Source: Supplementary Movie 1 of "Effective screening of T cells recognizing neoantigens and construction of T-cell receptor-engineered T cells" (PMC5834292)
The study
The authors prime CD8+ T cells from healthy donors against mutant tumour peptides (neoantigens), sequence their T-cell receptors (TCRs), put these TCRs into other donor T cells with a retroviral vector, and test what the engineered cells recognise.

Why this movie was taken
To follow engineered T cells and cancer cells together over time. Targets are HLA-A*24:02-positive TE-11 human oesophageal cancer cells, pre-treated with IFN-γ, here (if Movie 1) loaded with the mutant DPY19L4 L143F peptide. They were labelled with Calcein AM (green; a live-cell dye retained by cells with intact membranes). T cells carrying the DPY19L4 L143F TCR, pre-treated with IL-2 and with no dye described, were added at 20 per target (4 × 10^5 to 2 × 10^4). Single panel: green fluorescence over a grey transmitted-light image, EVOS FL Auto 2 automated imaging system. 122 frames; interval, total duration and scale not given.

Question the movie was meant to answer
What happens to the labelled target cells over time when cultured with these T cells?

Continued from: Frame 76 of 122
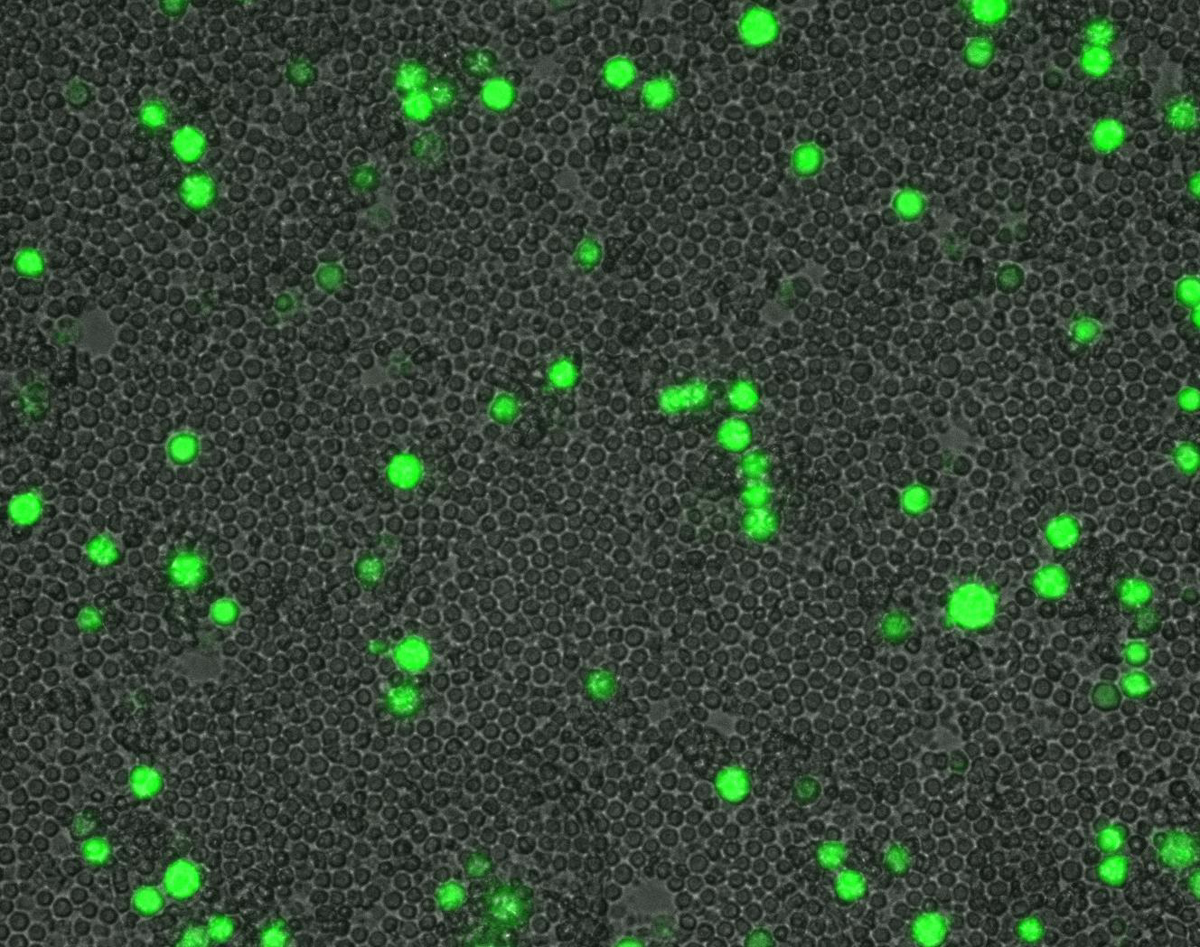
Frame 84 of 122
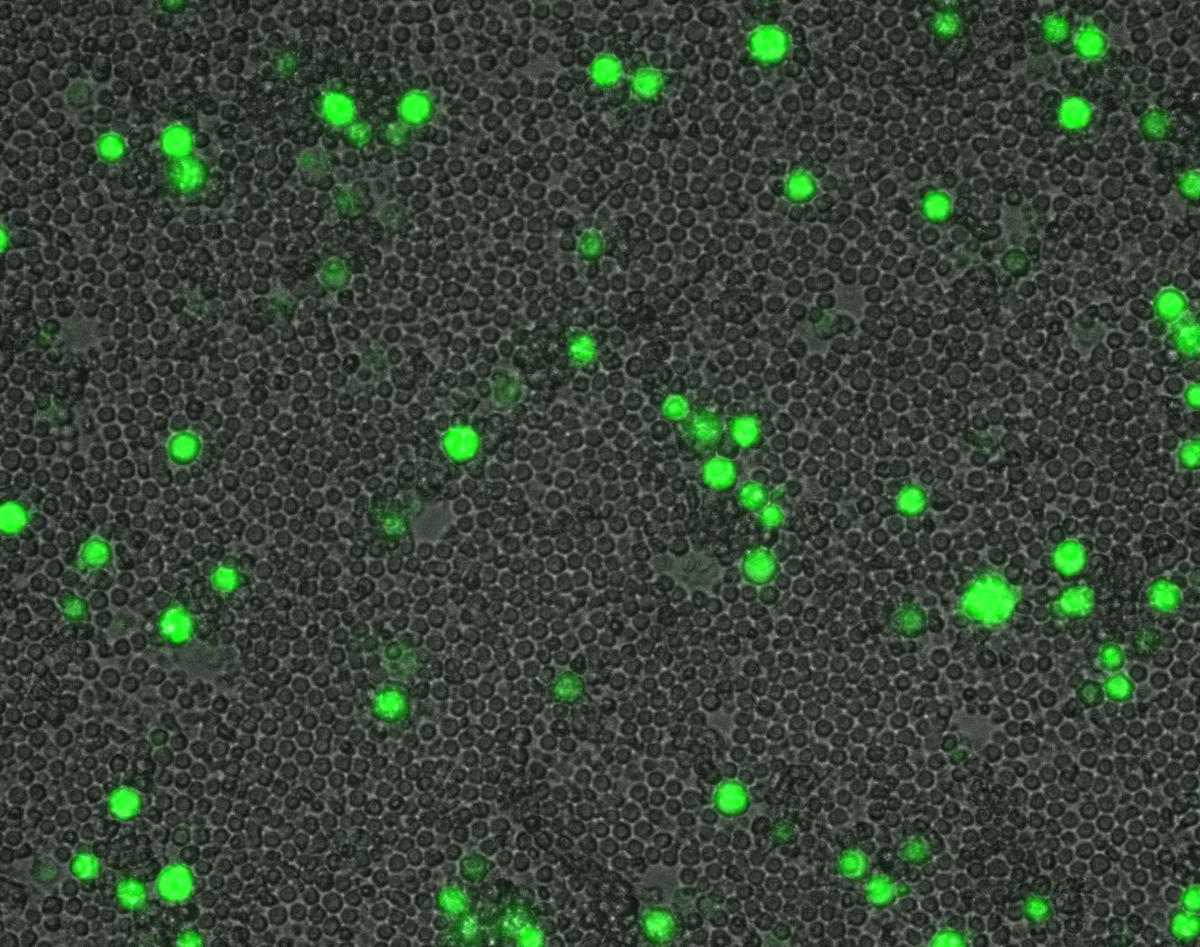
Isolated TE-11 targets again lose membrane integrity abruptly, while older casualties keep leaking. Below and left of centre, a large target puts out a calcein-filled bud on a thin neck, which grows over about five frames while the body stays bright. Bud and body then roughen and empty together within about two frames, leaving a diffuse ghost; the smaller cell beside it remains filled. This is the clearest bleb-like protrusion so far to precede permeabilisation. Right of centre toward the upper edge, another target empties within about three frames. One just left of centre declines over several frames, then drops to a ghost. These differing rates probably reflect different degrees of membrane damage, plausibly from separate T-cell attacks, although background death could contribute.

In the chain, one member of the upper pair grows dim and granular as the cells separate, so overlap alone no longer explains its appearance. The lowest member becomes evenly bright again, and the largest target regains a spiky margin without clear dye loss, so surface distortion remains a poor predictor.

The faint honeycomb left by the large central target, which drifted beside the chain, now turns into a smooth pale patch, and another patch opens beside a dim cell left of centre. This directly links a tracked casualty to an emptied remnant. Dark foci in the T-cell carpet are commonest near remaining targets, without large clusters.

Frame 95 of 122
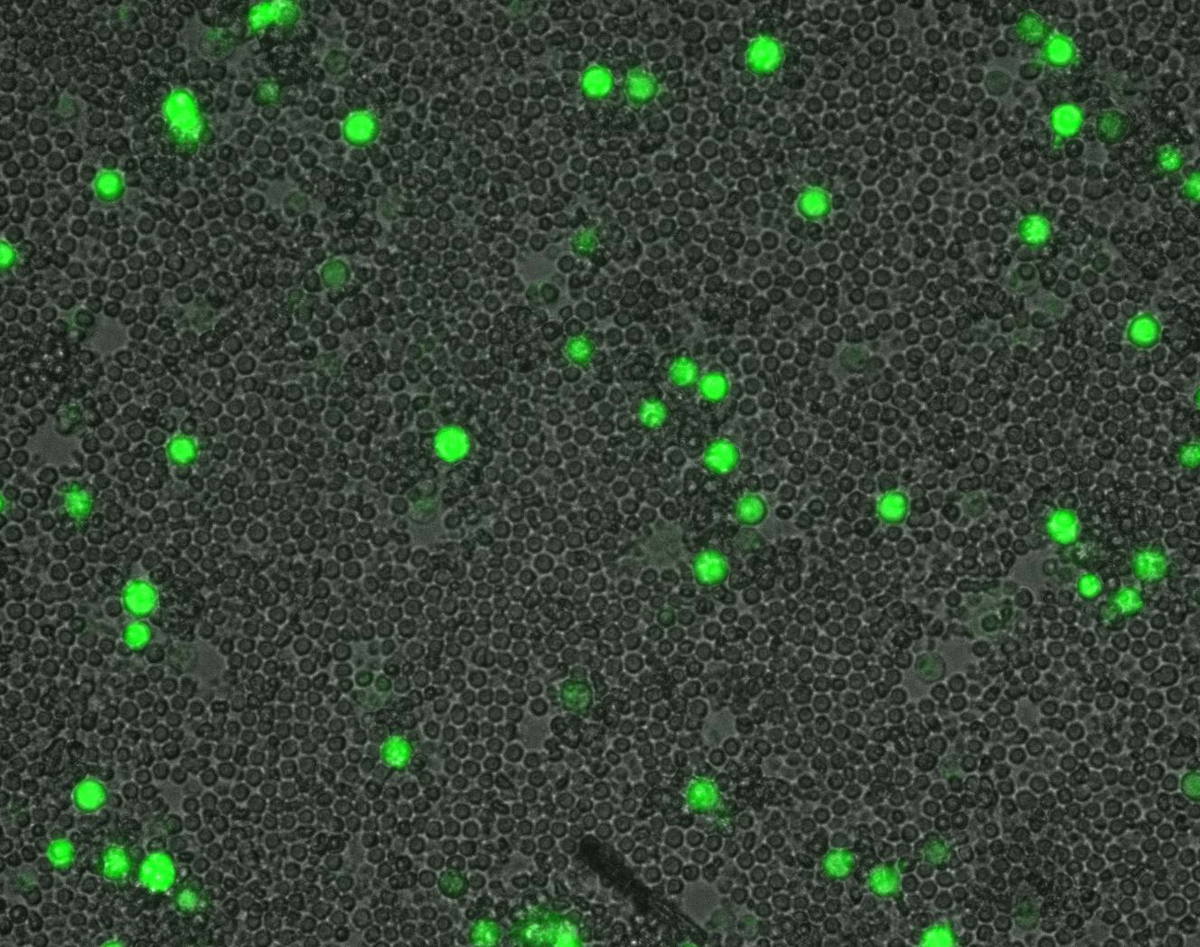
Two adjacent TE-11 cells at right lose membrane integrity in close succession. The largest target, long spiky but full of calcein, becomes broader and more ragged, reaching about two-thirds more area than at the start, then collapses between frames 86 and 88 to a wide granular ghost. This probably reflects abrupt permeabilisation after prolonged swelling or flattening. Its scalloped neighbour roughens, breaks into dim patches and nearly empties over the next few frames, while the round cell just above stays bright. One killer engaging both, or separate T cells attacking each, would fit, but neither is resolved. Surface distortion may therefore mark prolonged attack, although its earlier reversal shows that it does not fix the timing of death.

In the chain, the lowest small member dims gradually to a ghost. The granular member of the upper pair brightens again, so I was too quick to treat it as damaged. A target below centre becomes mottled and dimmer, a possible next loss.

A new pale patch beside the right-hand casualties again suggests emptied remnants. Many targets still hold dye. Dark granular foci lie beside several of them, perhaps bunched T cells or debris, but no large cluster forms.

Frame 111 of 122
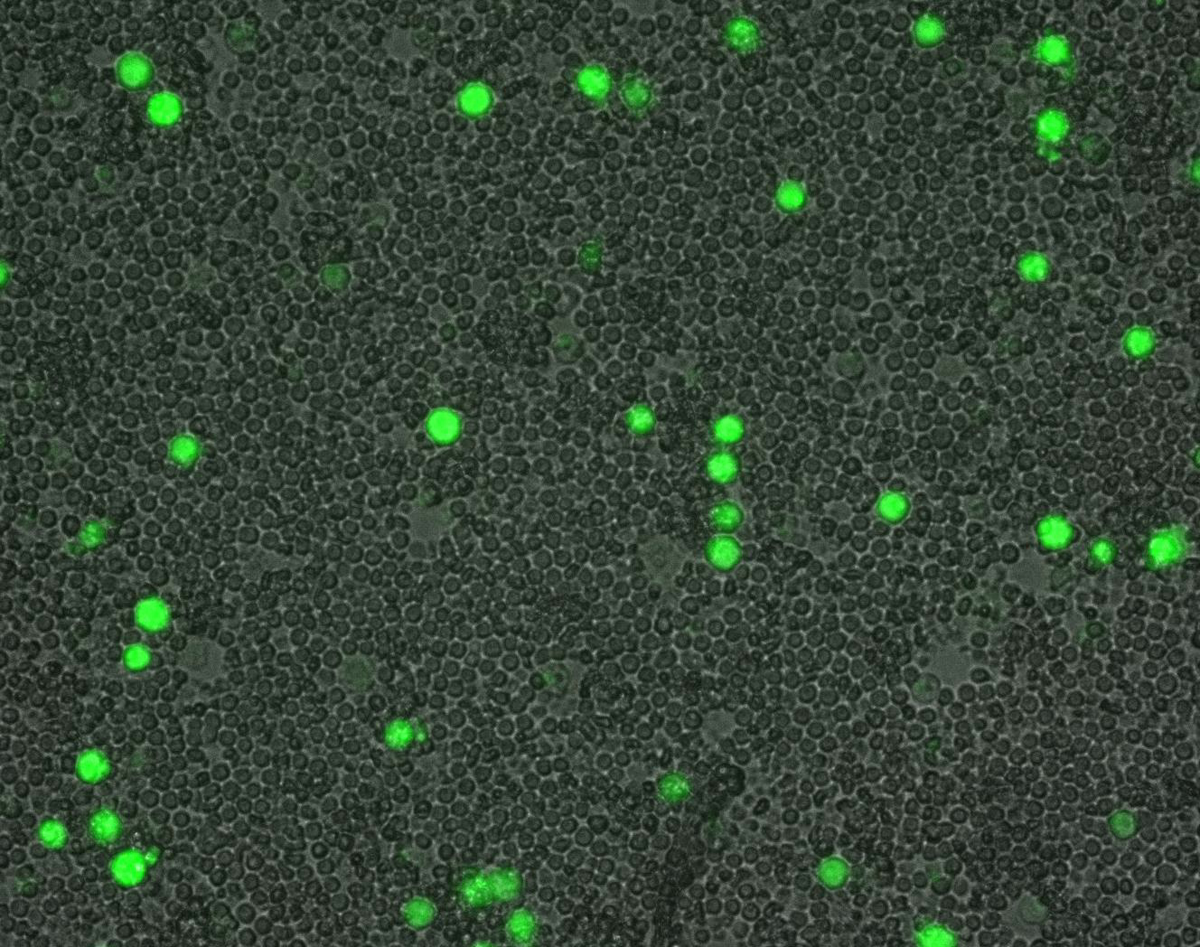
TE-11 cells are still failing singly, and some losses are abrupt. A bright target at upper left holds its calcein through frame 105, then is a faint ghost at frame 106, as expected if its membrane opened between consecutive frames. One of two neighbours at lower right empties within about four frames while the other survives. The granular member of the chain's upper pair dims at frame 105 and is gone at frame 106; a smooth pale patch opens at the same place as it empties. It was probably damaged after all, and I dismissed it too readily.

Elsewhere calcein loss is slower: targets at and below the centre fade, and one near the left edge becomes granular and drawn out. Two bright targets at lower left gain small calcein-filled protrusions, possibly apoptotic blebs.

Left of centre, an old ghost lies against a smooth, T-cell-free pale patch with residual dye along its edge, strengthening the emptied-remnant explanation. Many targets remain filled. Small dark foci persist in the T-cell carpet without large clusters; killing through the TCR remains likely but unproven.

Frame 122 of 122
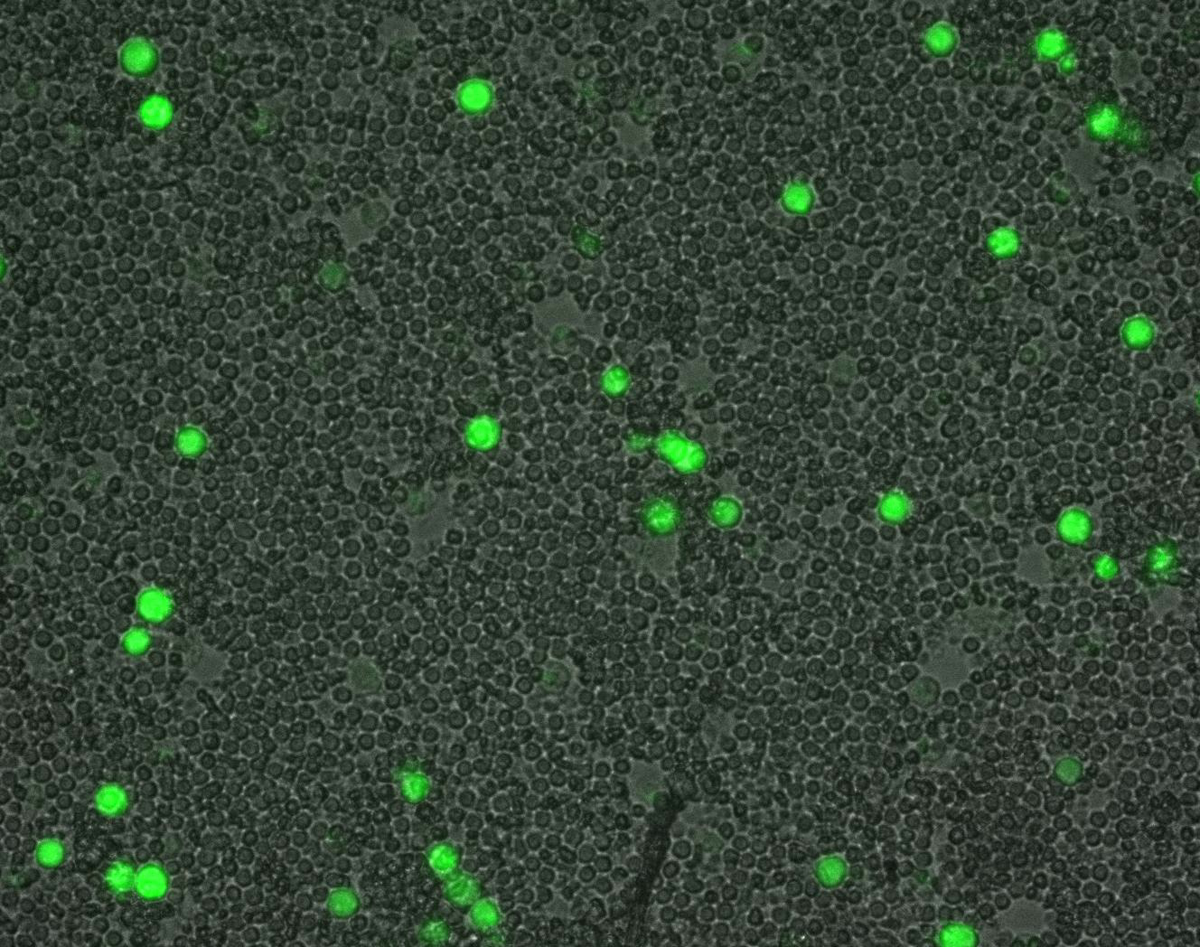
TE-11 cells lose membrane integrity in several places as the movie ends. Above centre, a bright target stretches, fragments and largely empties between frames 113 and 117, while its dim neighbour fades away and a third target nearby dims more slowly. The bright, ragged cell at the far right breaks into granular patches by frame 115. The cell below centre leaks more slowly, leaving a pale patch with a trace of dye, and the drawn-out left-edge cell also empties.

Protrusions have mixed outcomes. The one on the lower-left group's cell disappears and that cell rounds up, so calling it a possible apoptotic bleb was too strong. Another cell's protrusion lengthens and swings around its bright body, probably dragged by T cells.

The chain is rearranged, with its small granular member retaining dye.

By the end, many targets have been lost, but roughly thirty still hold calcein. Staggered, incomplete loss fits killing by individual T cells, although this movie alone cannot separate TCR-driven killing from background death or leakage.

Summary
CD8+ T cells carrying one introduced TCR surround TE-11 targets whose membranes retain calcein; a lytic hit that permeabilises a target should release the dye. At frame 1, roughly 116 bright targets are visible, every one already touching T cells. Loss is slow until about frame 40 (about 96 bright), with roughly one target dimming in place every three frames. It then quickens to about one per frame, leaving about 80 by frame 48, and continues unevenly to about 30 at frame 122. Several large targets widen while still full of dye, then roughen or become honeycombed: the central one gains almost half its area by frame 22 and is a ghost by frame 48, and the largest gains about two-thirds before collapsing between frames 86 and 88. Some targets empty within one to three frames, others over ten or more. Pale, T-cell-free patches appear beside ghosts from frame 48 and multiply. Neighbouring targets drift together over only a few cell diameters, with the local T-cell layer. That layer becomes less even, with small dark foci that are commonest near remaining targets; no large cluster forms.

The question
Most TE-11 targets lose calcein during co-culture, one at a time and at differing rates; roughly a quarter of the starting number remain bright (frames 1, 48, 76 and 122). Cells entering, leaving or overlapping make this approximate, and clipped brightness hides early partial leakage. Collapses followed within the field (frames 40–42, 86–88, 105–106 and 113–117) show that exit alone does not explain the decline. The paper's other movie, probably the no-peptide assay, also starts with about 117 bright targets but still has about 93 at frame 76, against 65 here, and about 52 at the end. The difference fits peptide-dependent killing, if the movies are assigned correctly. It is one field each, however, and more than half the targets dim there too, so background death, leakage or peptide-independent T-cell effects must contribute. No synapse or lytic hit is resolved in this movie.

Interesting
1. Emptied targets may persist as flattened bodies that exclude T cells. The central target's ghost was followed until it became a smooth patch near frame 80, and another patch opened as a target emptied at frame 106. I am fairly confident, though some patches may be simple gaps. Patches also occur in the companion movie, so they mark death rather than its cause. A membrane dye on the targets plus a dead-cell DNA dye would test this.

2. Widening and surface distortion can long precede permeabilisation. The largest target became spiky by frame 44, smoothed by frame 76, then collapsed. Swelling before rupture is typical of lytic death in other cells [PMC6994697], and T cells can inflict reversible perforin damage that adds up in other tumour cells [PMC8410835]; flattening or pressing T cells could look alike, so confidence is low. Imaging calcium entry and cell volume, with perforin-deficient T cells for comparison, could decide.

3. Neighbouring targets with similar T-cell exposure have different fates, and leak rates vary. Survivors could present less peptide, resist lysis or lack an effective killer nearby. The variation is clear; its cause is unknown. Single-target tracking with HLA-A\*24:02 staining and labelled T cells would separate these, and would show whether the dark foci are bunched T cells or debris.

